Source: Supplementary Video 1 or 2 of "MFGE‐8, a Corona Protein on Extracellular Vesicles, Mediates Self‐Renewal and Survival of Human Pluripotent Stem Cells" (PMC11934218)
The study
The authors grow human pluripotent stem cells without feeder cells or serum and ask what the proteins and extracellular vesicles that the cells secrete do for them. One secreted protein, MFGE-8, is tested by adding an antibody that neutralises it.

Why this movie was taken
It belongs to a set of three live recordings of human embryonic stem cells (line BG01), grown on Matrigel in mTeSR medium: untreated, with 5 µg/ml normal mouse IgG, or with 5 µg/ml anti-MFGE-8 neutralising antibody. This file is most likely one of the two control conditions (untreated or IgG), but which one is not certain. Single panel, bright field, JuLI Br imager, no fluorescent marker. The recording is described as 48 h; the file has 474 frames, so about 6 min per frame if evenly spaced. No clock or scale bar is visible in the frames supplied; scale not stated.

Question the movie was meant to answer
How do the colonies and the individual cells behave over two days in this condition, in growth, shape and survival?

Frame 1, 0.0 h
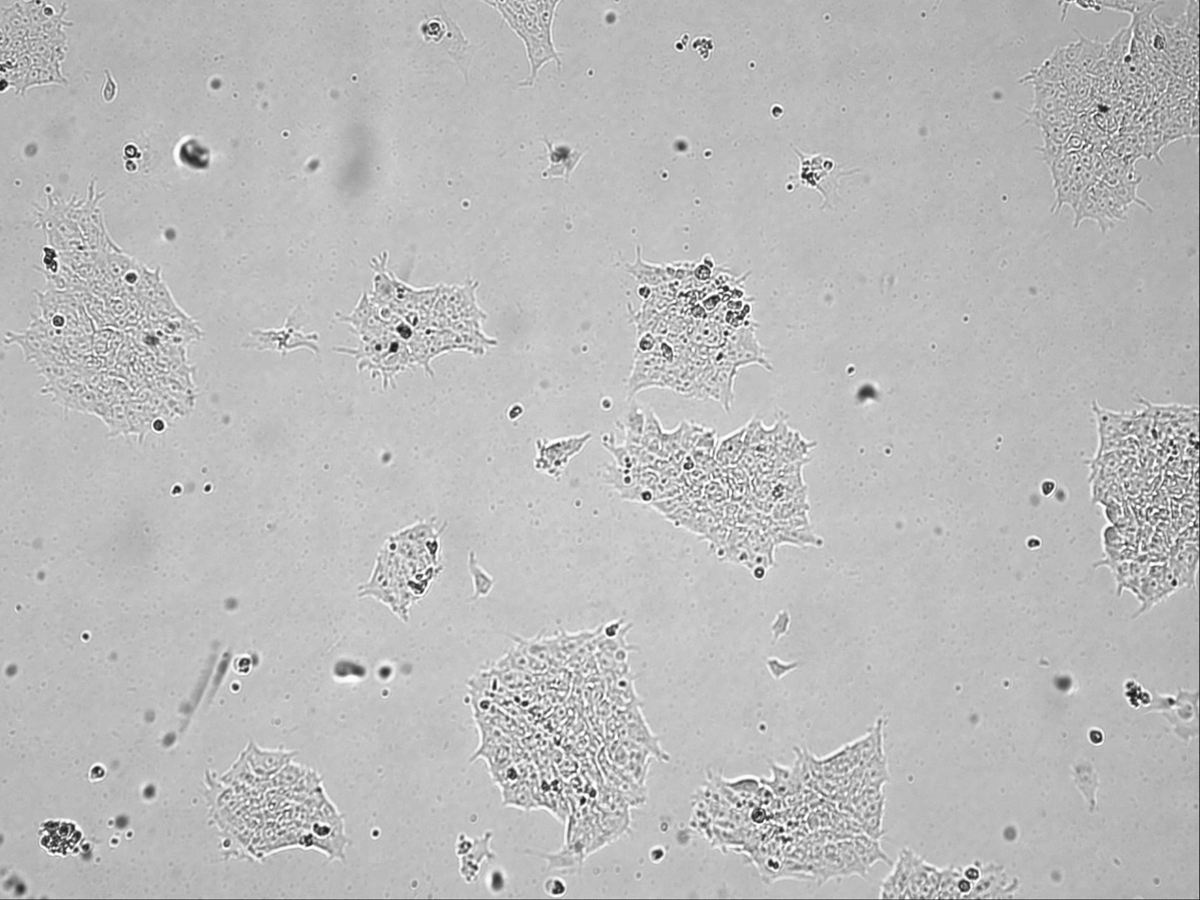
These human embryonic stem cells grow as epithelial islands. From other work, E-cadherin and actomyosin hold the cells together, integrins anchor them to the laminin-rich Matrigel, and FGF2 and TGF-β in mTeSR sustain pluripotent self-renewal. The cells also condition their own surroundings with secreted proteins and vesicles. One of these, MFGE-8, can bridge αv integrins, through its RGD motif, to phosphatidylserine on vesicles or dying cells, so it could plausibly affect adhesion, survival or debris clearance. The set asks what is lost when an antibody blocks it; this file is probably a control, showing growth with MFGE-8 left active.

The colonies have already attached and spread, probably from passaged clumps. About a dozen flat islands of very different sizes are separated by bare matrix, leaving ample room to expand. Their margins are drawn into spikes with concave arcs between them, which suggests protrusions anchored to matrix while contractile edges pull inward. A few single cells and tiny groups have also spread, although isolated human stem cells generally survive poorly. Dark, refractile round bodies lie on colonies and between them; many are probably dead cells or fragments from plating, but some could be rounded mitotic cells, which one frame cannot distinguish.

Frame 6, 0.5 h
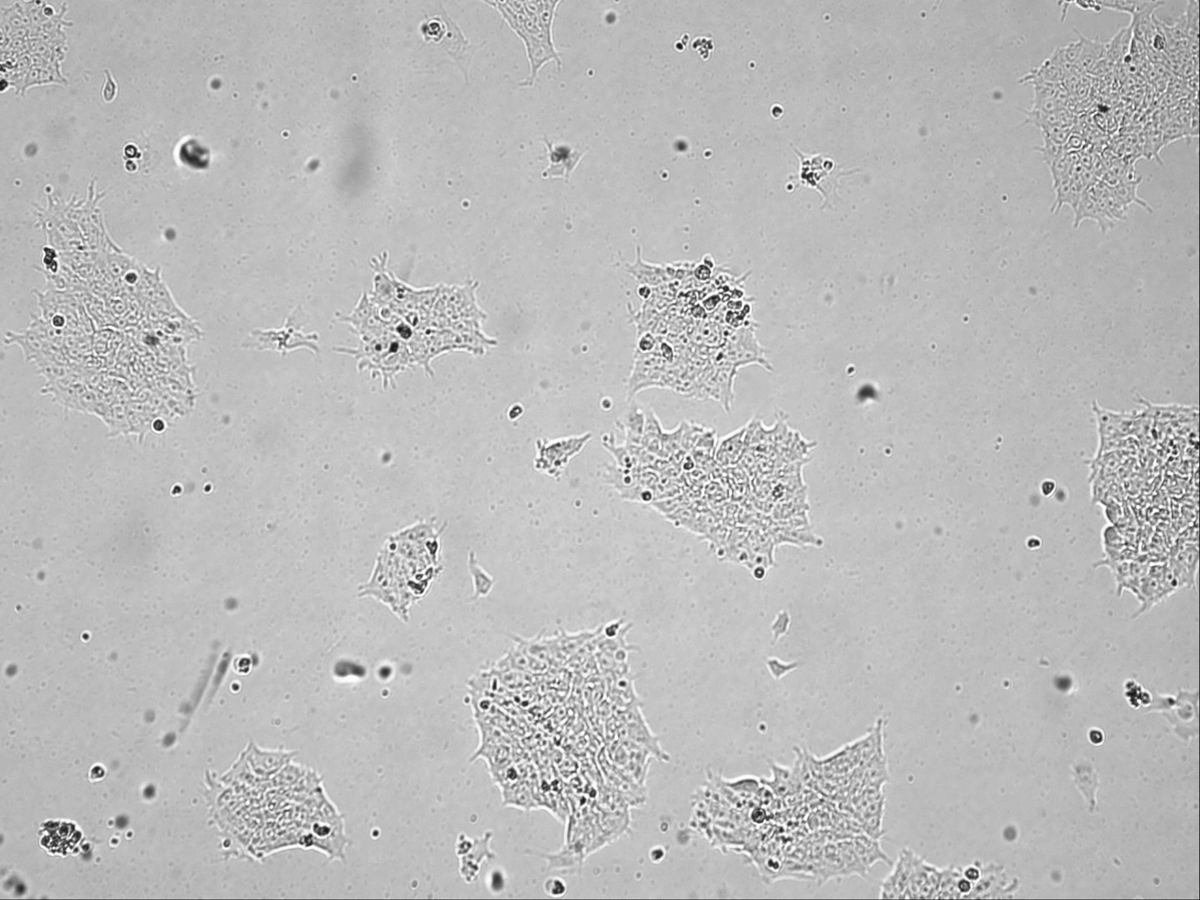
Nothing about the cells can be read from this nominal half hour, because the colonies are shown in the same acquired image as at 0.0 h. The file holds each picture for six frames, so the living system is sampled only about every 37 min. The unchanged spikes, concave arcs and isolated cells are therefore no evidence of stable adhesion or arrested motility, and no cell can be seen to round up, divide or detach.

That sampling also limits what can be learned later: rounding for mitosis may be caught in only one or two images, while a dying cell or a slow colony fusion should be visible in several. In other recordings the edge protrusions of human stem cells extend and retract within minutes, so individual protrusions cannot be followed here, only their net effect.

The dark round bodies remain unresolved: a single image cannot separate dead cells from mitotic ones.

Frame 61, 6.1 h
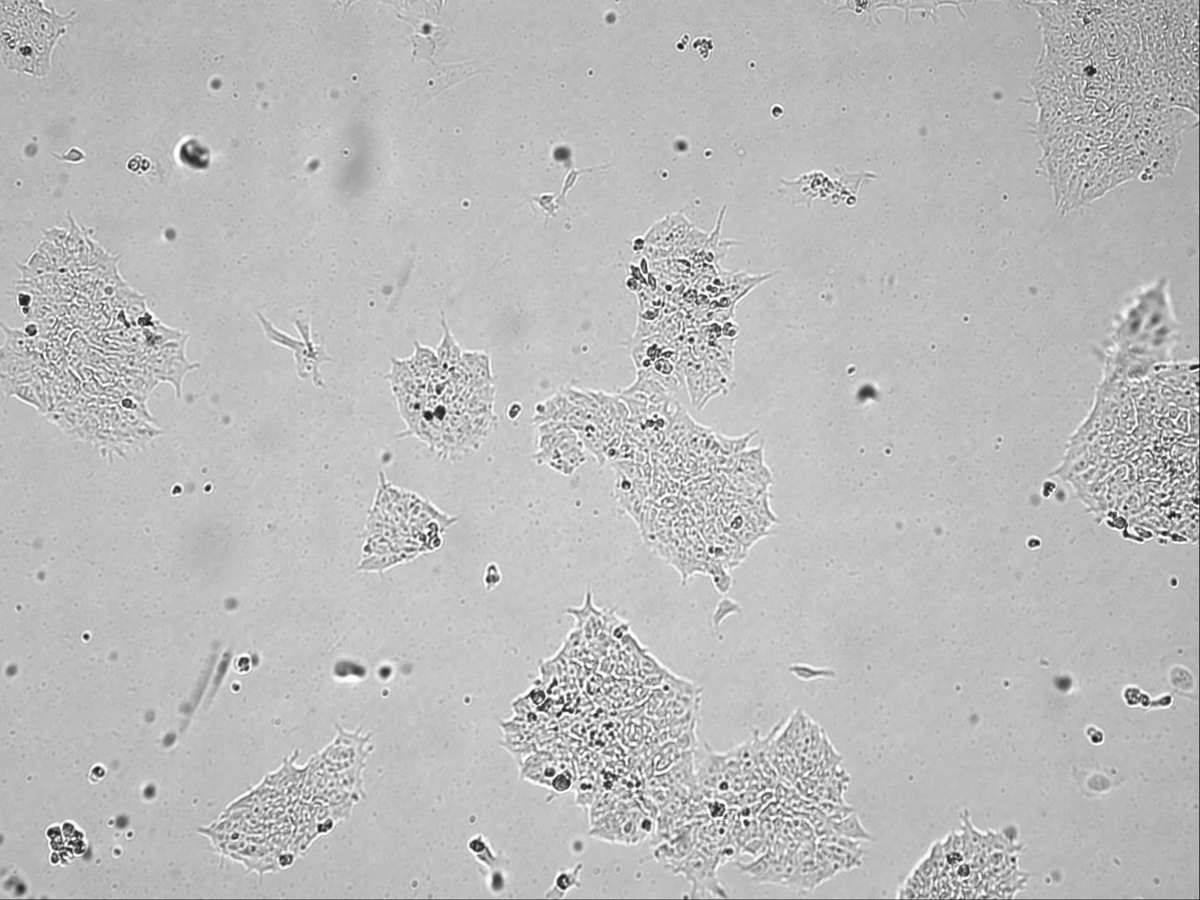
The colonies are now clearly motile, and neighbours are joining although total cover has barely grown, from about 27% to 30% of the field. The two central islands first touch through a thin bridge of cells, which broadens until they share a sheet. The small cluster beside them fuses in next, and the large lower colony merges with its neighbour. Whole islands shift and reshape with spikes extending and retracting, probably through edge protrusion, actomyosin contraction and new E-cadherin junctions. At the right colony, a thick, out-of-focus clump of cells enters from outside the field and sits against its rim by about 5 h, apparently standing above the flat layer.

One isolated spindle-shaped cell shrinks into a knobbly remnant by about 1.8 h and does not respread, which suggests apoptosis, while two other single cells keep crawling. Dark bodies on the large lower colony gather into clumps at its flank, so moving cells probably sweep them along. Engulfment, where MFGE-8 could act, is not resolved.

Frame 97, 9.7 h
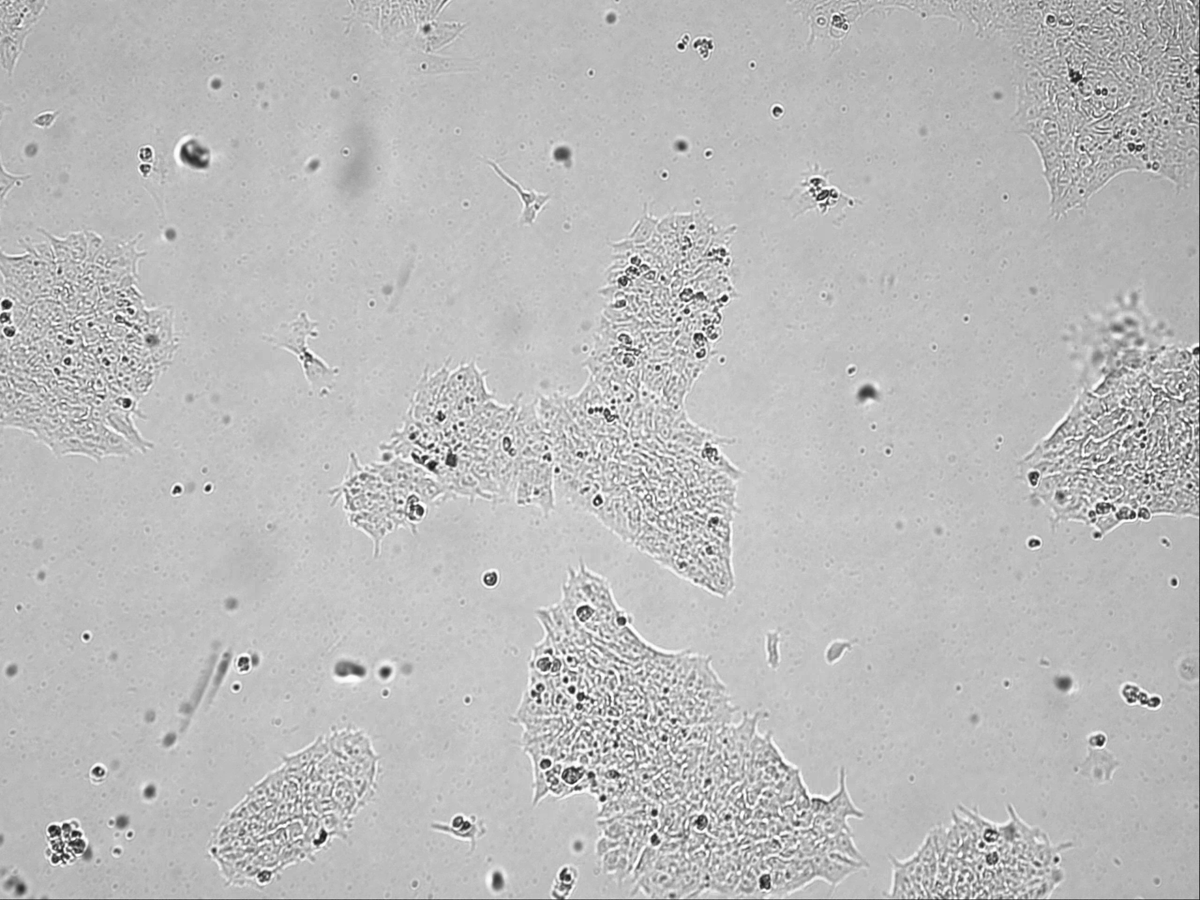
The islands are still coalescing, and the smaller ones now join in a chain. The compact round colony meets the central sheet at about 7.3 h through a narrow contact that widens into a continuous bridge by 8.5–9.1 h. The small cluster beside it extends a pointed protrusion toward it and joins by 9.1 h. Contact followed by broadening fits protrusion-led encounter and new cadherin junctions, though chance meeting or attraction by secreted cues cannot be separated.

After fusion the groups remodel as single sheets: the notch between the two lower colonies fills in, and the central sheet's lower margin straightens into a smooth edge, probably under actomyosin tension. Merging enlarges each sheet but not the culture, whose cover rises only from about 30% to 32%.

A round body lying in the gap is enclosed within the new bridge, so fusion can trap debris without engulfment. The remnant of the shrunken spindle cell rounds by 7.3 h on the same spot and stays round, which supports its death. The two crawling single cells touch at about 7.9 h and part again by 8.5 h, so contact alone does not bind them.

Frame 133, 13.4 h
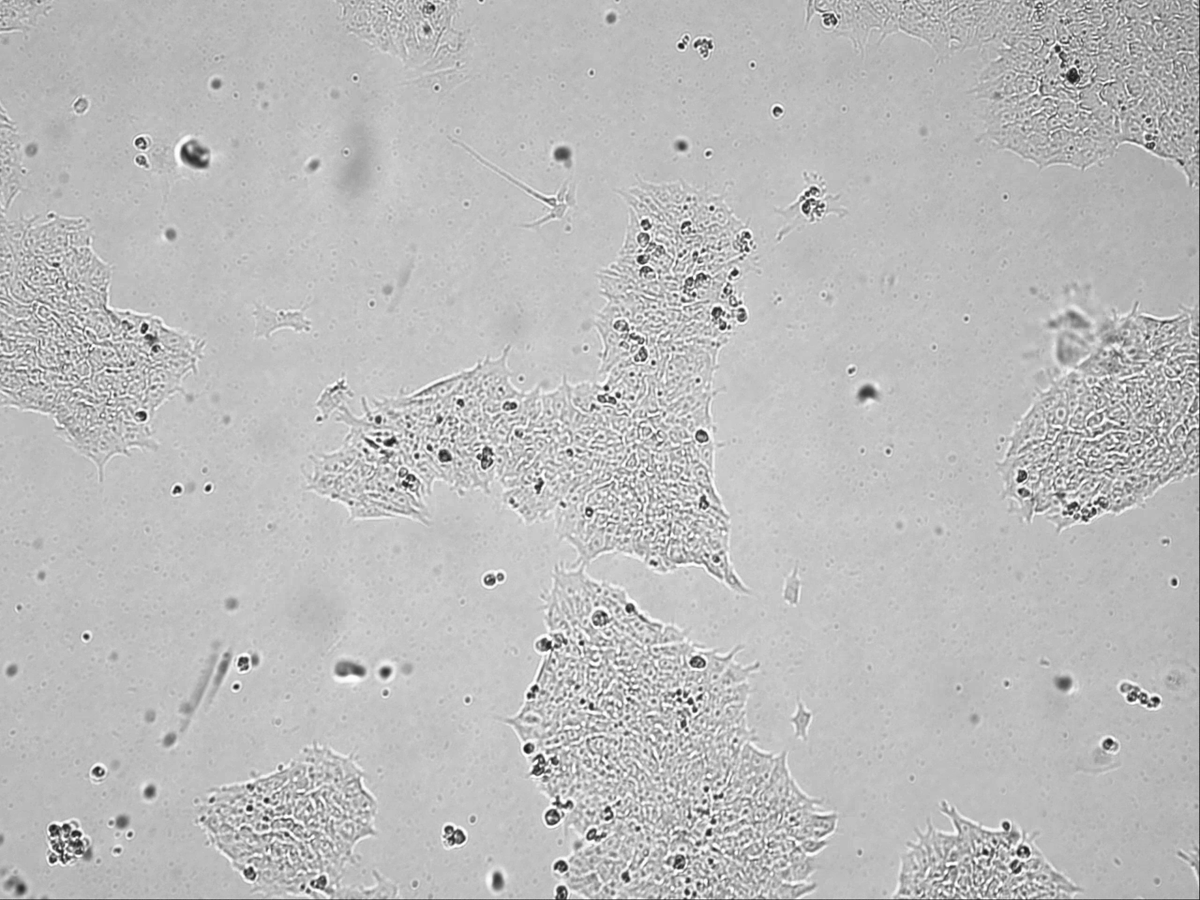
The two large central colonies are now moving into contact. From about 11.6 h the upper sheet's lower margin spreads toward the lower colony, losing its taut oblique edge, and at 13.4 h facing spikes meet or nearly meet across the gap. A stable junction cannot yet be judged. The chain behind it widens into a thicker arm, so earlier fusions have held.

Single cells behave differently. Two small crawling cells approach each other around 11.6–12.2 h, then separate, so proximity alone does not produce lasting adhesion. An elongated, lobed cell or pair resolves into two by 11.6 h; one migrates to the arm's tip. Division or simple separation could explain this.

Death is also continuing: a spread cell between the lower colonies retracts into round bodies, while the free round body gains a smaller neighbour by 11.6 h, probably an apoptotic bleb, supporting the earlier reading. Bodies on the lower colony collect at its retreating flank, suggesting passive transport or shedding rather than clearance by engulfment.

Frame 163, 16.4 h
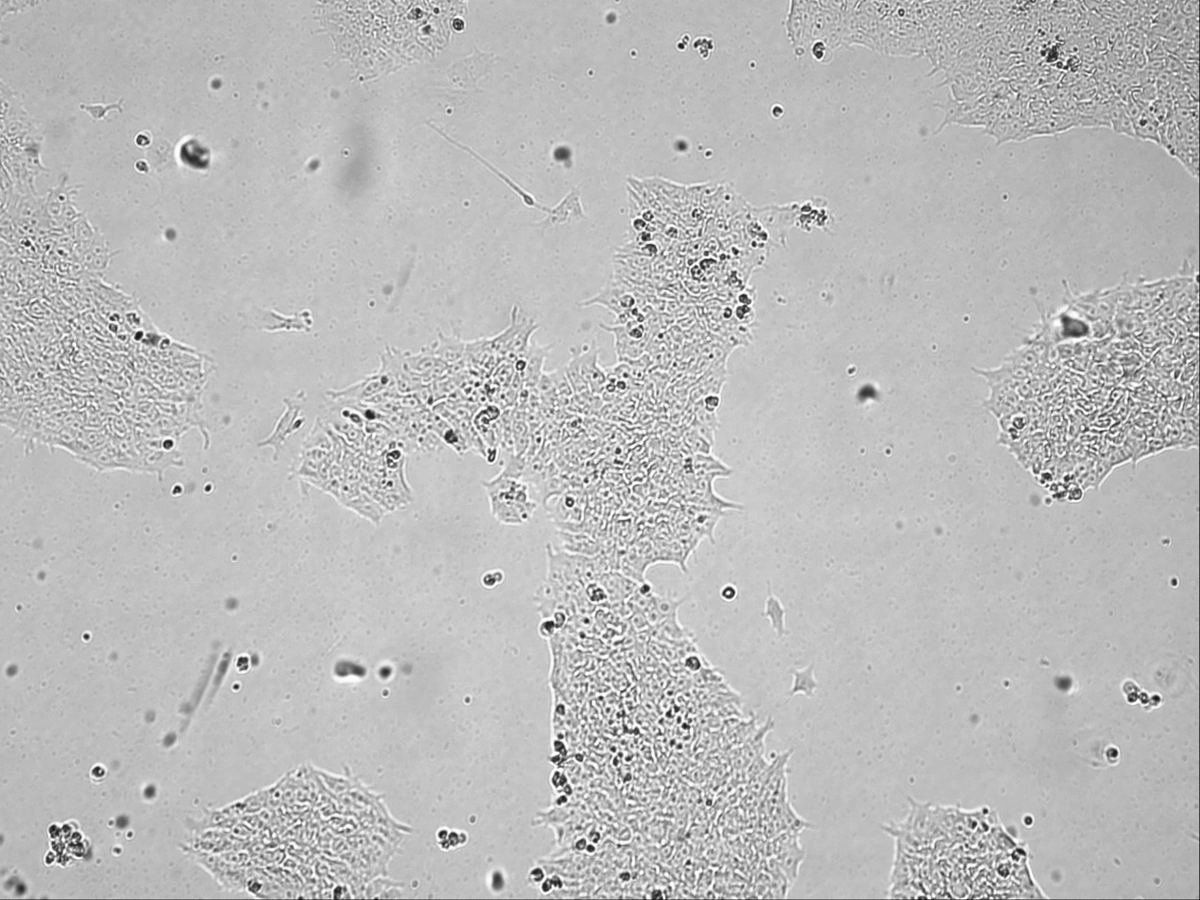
The two large central colonies have now fused, so the tentative contact at 13.4 h did become a stable junction. Touching spikes remain a narrow neck until about 14.9 h, then the neck broadens quickly into a continuous sheet by 16.4 h. A smooth concave notch remains on one side, probably under tension from a contractile edge.

Cohesion is also being lost, which qualifies my remark that earlier fusions had held. The arm thins where it meets the sheet, a small cluster is drawn out from its underside until nearly separate, and the tip cell crawls free. Opposing traction from migrating groups probably strains these junctions.

The upper sheet's trailing corner retracts and leaves a round body at 14.4–14.9 h that stays round and does not respread, probably a detached, dying cell. Elsewhere the sheet's top edge reaches a spread cell carrying dark bodies; whether it incorporates or clears them is unresolved. The left colony's margin advances while the upper-right colony's lower edge withdraws, so edge movement alone cannot measure growth.

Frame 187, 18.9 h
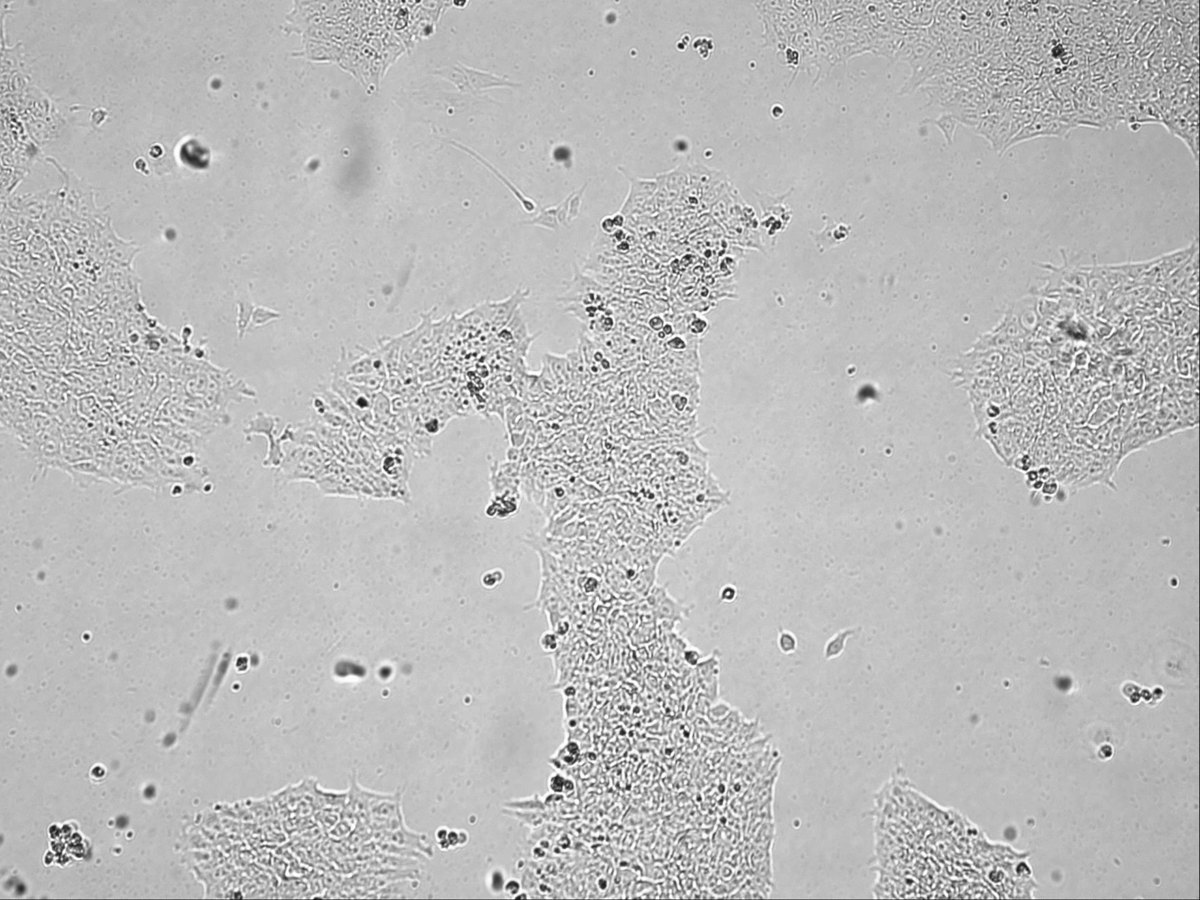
The fused central colonies now remodel as one sheet. Facing spikes on the flank draw together and the notch between them is lost by about 17.7 h, while the neck's concave notch opens into a shallower curve. Actomyosin tension and forward spreading probably both contribute. The lower sheet's spiky flank smooths as it moves inward, so its cells are rearranging rather than simply expanding. The right colony spreads out beyond the thick clump at its rim, which by 17 h lies surrounded by flat cells and still out of focus, as a raised mound would.

The small underside cluster did not escape: it rounds by 17.0 h and is a compact clump of dark bodies by 17.7 h, still tethered by a strand of cells. It is probably dying, or its cells rejoined the sheet and left debris gathered at the tip.

The arm's freed tip cell is round at 17.7–18.3 h and has respread in a two-lobed shape by 18.9 h. Reversible rounding favours mitosis over death, though two daughters are not yet resolved.

At the upper corner, spread cells carrying dark bodies separate, one leaving the sheet, so that contact brought no stable incorporation or visible clearance.

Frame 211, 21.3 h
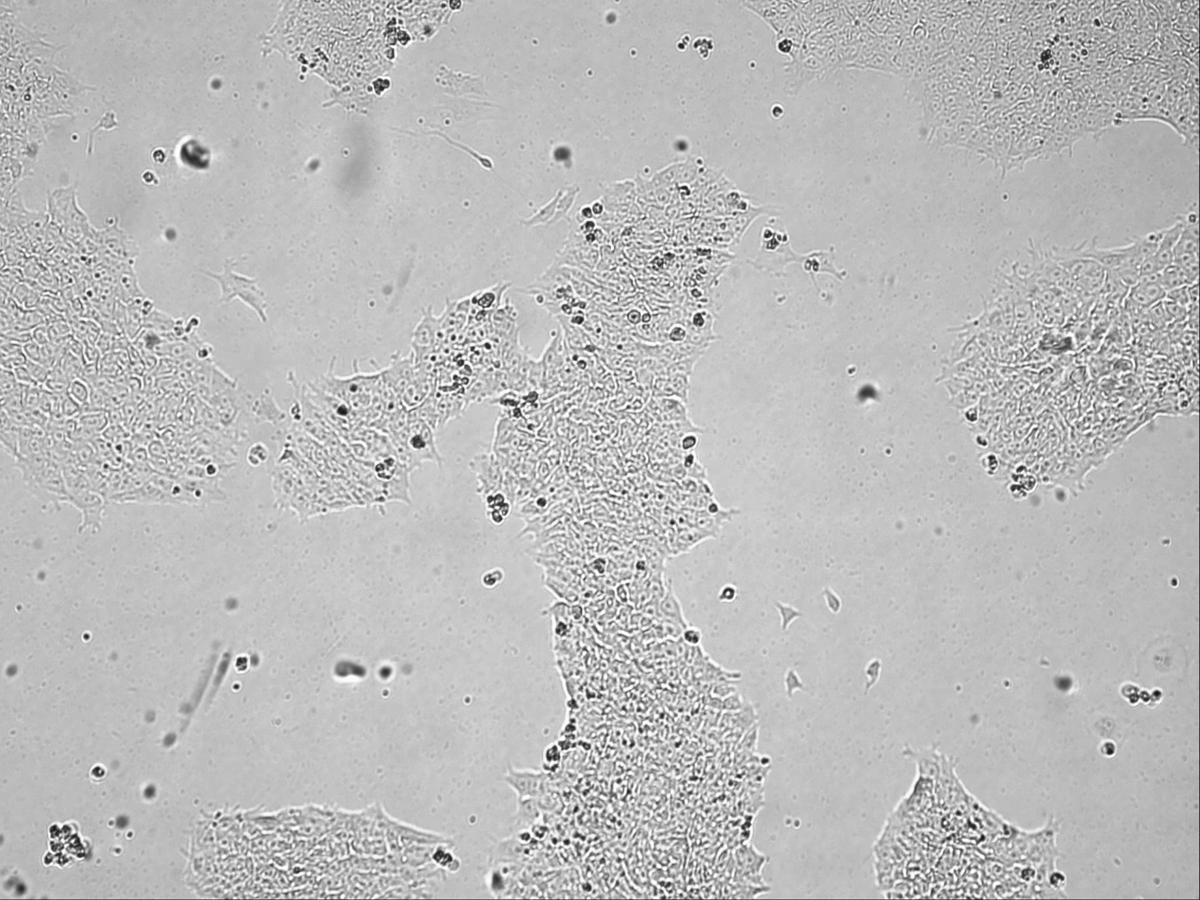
Isolated cells are now dividing, the clearest proliferation so far. Beside the lower part of the central sheet, one of the two cells that have crawled alone since the start is round at 18.9 h and its neighbour, which had just touched it, rounds at 19.5 h. By 20.1 h each is a pair, and by 21.3 h four small spread cells have moved apart. Rounding, splitting and respreading within about two hours fits mitosis and cytokinesis. The near-synchrony suggests the parents were sisters, although that is a guess. At least these cells survive and cycle without colony contact in this condition.

The arm's tip cell also divided: by 19.5 h its two lobes are separate cells. One spreads and by 21.3 h nearly bridges the arm's tip and the left colony, while the other stays round from 20.1 h, longer than mitosis should take, so it may be dying.

The sheet's margin advances over the strand holding the underside cluster, so the strand's cells rejoin while the dark clump stays compact at the edge. The arm's junction with the sheet narrows, and dark bodies gather there from 20.7 h; they could be strained cells dying or debris being swept in.

